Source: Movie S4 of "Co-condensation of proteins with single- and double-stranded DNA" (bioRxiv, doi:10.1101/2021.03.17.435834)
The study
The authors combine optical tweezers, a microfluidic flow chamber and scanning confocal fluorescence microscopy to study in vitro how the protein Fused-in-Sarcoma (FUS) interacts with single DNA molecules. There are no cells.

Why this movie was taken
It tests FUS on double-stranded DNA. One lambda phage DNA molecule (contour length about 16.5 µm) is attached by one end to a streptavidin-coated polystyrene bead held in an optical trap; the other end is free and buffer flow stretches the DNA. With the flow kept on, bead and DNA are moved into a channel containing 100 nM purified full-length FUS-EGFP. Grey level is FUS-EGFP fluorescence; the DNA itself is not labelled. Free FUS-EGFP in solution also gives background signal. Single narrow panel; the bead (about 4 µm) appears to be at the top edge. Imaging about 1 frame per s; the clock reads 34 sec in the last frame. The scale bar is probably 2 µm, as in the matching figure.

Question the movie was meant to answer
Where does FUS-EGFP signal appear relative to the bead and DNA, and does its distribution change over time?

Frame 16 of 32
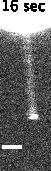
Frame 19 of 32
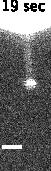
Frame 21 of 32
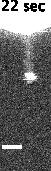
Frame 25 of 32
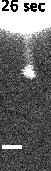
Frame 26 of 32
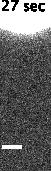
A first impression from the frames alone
One 2.5 µm jump toward the bead that does not relax, with no matching gain in the body. Frames: the body moves about 2.5 µm toward the bead between two scans, about five times its usual step. It then stays there and later advances further. Its bright area does not clearly grow, no strand is left downstream, and the remaining strand does not clearly brighten. Knowledge: uptake of coated strand should add FUS to the body, and recoil of slack strand should raise signal per unit length. Inference: FUS may have bridged to a distant segment and captured a loop in one event. Such a loop could be out of focus, loosely packed or partly stripped of FUS. A lasting flow change or display saturation could also account for the mismatch.

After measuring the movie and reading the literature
FUS clump on DNA makes one big jump
On one DNA molecule held in flow, a clump of the protein FUS at the free end moved 2.5 µm toward the bead within about a second and stayed there; the jump is real in this single recording, but its cause is untested and the supposed lack of added protein is within measurement noise.

First, the limits: this is one jump in 21 steps of one DNA molecule. No other flow-stretched movie exists to repeat it, and the file holds no flow, force or DNA signal. Its cause is therefore untested.

FUS coats a lambda DNA held by one end in flow, and a bright body at the free end travels toward the bead. Between the 18 s and 19 s scans the body moves 2.5 µm. Its other 20 steps average 0.34 µm and never exceed 0.73 µm. It does not return, and it advances again at frame 21. The bead edge is still and no frame is missing. The jump is real.

A lasting flow drop would have made the strand about 1.6 times denser; it is 1.06 ± 0.07 times its earlier value, and the same measure sees the earlier rise in coating. The direction of the strand is unchanged at frame 19. It drifts slightly lower afterwards, on a short and noisy strand, so a brief lull during which slack was captured stays possible. No in-focus tail trails below the body.

The second half of the finding, a body that fails to gain the swallowed FUS, does not hold up as a measurement. Several facts do point that way: area and fitted brightness barely change at frames 19-20, late strand density implies a gain of 10.9k units, a hidden bright core makes those fits worse, and almost all later values sit below trend. But measured against the movie's own gradual uptake, the shortfall is about one standard deviation (z = -1.2 and -0.8; mean of frames 19-25, -1.1). The core is clipped and the body shakes during the raster scan. In Movie S5 slow uptake also raises displayed brightness far less than the absorbed strand would imply, while the authors' photon counts grow linearly (Fig 6G).

The best reading is one rapid, lasting condensation step. Loop capture and a burst of continuous uptake or release of a snag are about equally likely; nothing here separates them. Loss or hiding of FUS is possible but not needed.

The paper says the condensate moves rapidly and grows. Fig 6B skips from 12 to 20 s, so the jump is not shown as an event; Figs S2, S5 and 7 do not show it. Distant looping by ParB condensates and free-end compaction by SMC and HP1 are known. What is left is a single unreported FUS example.

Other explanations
1. Fast continuous uptake or snag release (about 40%, inside the best class). FOR: other steps are uneven too. AGAINST: needs about 2.5 µm/s against about 0.3 µm/s usual.
2. Brief flow lull, slack taken up before flow recovered (about 12%). FOR: compatible with unchanged strand density; no flow or force record; tilt drifts lower at frames 20-23 (0.058 to 0.028), although noisy on a short strand and back to 0.122 at frame 24. AGAINST: frame 19 tilt and bead edge unchanged; sensitivity of the bead edge to flow was not calibrated.
3. Lasting flow drop (about 5%). AGAINST: density ratio 1.06 against 1.57 predicted.
4. True FUS deficit: loop out of focus, loose or stripped (about 8%). FOR: no immediate gain; hidden-core fit. AGAINST: z about -1. Movie S5: slow uptake (L 142 to 58 px) raises the displayed body by 4.5k where strand density implies about 18-20k; second cycle 3.3k. The authors' counts rise linearly there, so clipped display deficits are ordinary. S5 differs in geometry and display.
5. Splice, missing frame or bead drift: rejected.
6. Fusion with an upstream second condensate: none seen in frames 16-18; under 3%.
7. Remainder, unassigned: a few per cent.

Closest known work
Nearest: PMC11317135 (opened by passages), ParB condensates compress adjacent DNA and loop distant DNA; sudden force drops release hundreds of nm. Same kind: condensate-driven distant looping. Differs: ParB, mostly seen on pulling.
PMC4725763 (opened by passages), BsSMC: bridging proteins compact flow-stretched lambda DNA from the low-tension free end to the tether.
PMC7932698 (opened by passages), HP1 alpha: DNA concentrates at the free end, then upstream DNA is rapidly and sequentially incorporated.
PMC7293030 (search abstract only), protamine looping in steps.
Left as new: one unreported 2.5 µm jump of one FUS-dsDNA end condensate. The journal version was not found by search.

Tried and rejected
Missing frame, bead drift, lasting slack, in-focus trailing loop, upstream second condensate: not supported. Mass balance by area, clipped sum, censored Gaussian and hidden-core fit: no immediate gain, but not significantly below the movie's own trend. First simulation (round body) suggested a real gain should be obvious. With raster jitter of 2-2.8 px (assumed values) a gain of 6.7k shifts the clipped sum by only 0.6-1.9k with a frame-to-frame SD of 1.9-2.2k, so the simple test has little power; these simulations give lower sums than the real body and are illustrative. A first tilt estimate (whole strand) fell from 0.070 to 0.033 ± 0.026; comparing matched positions removed the change at frame 19.

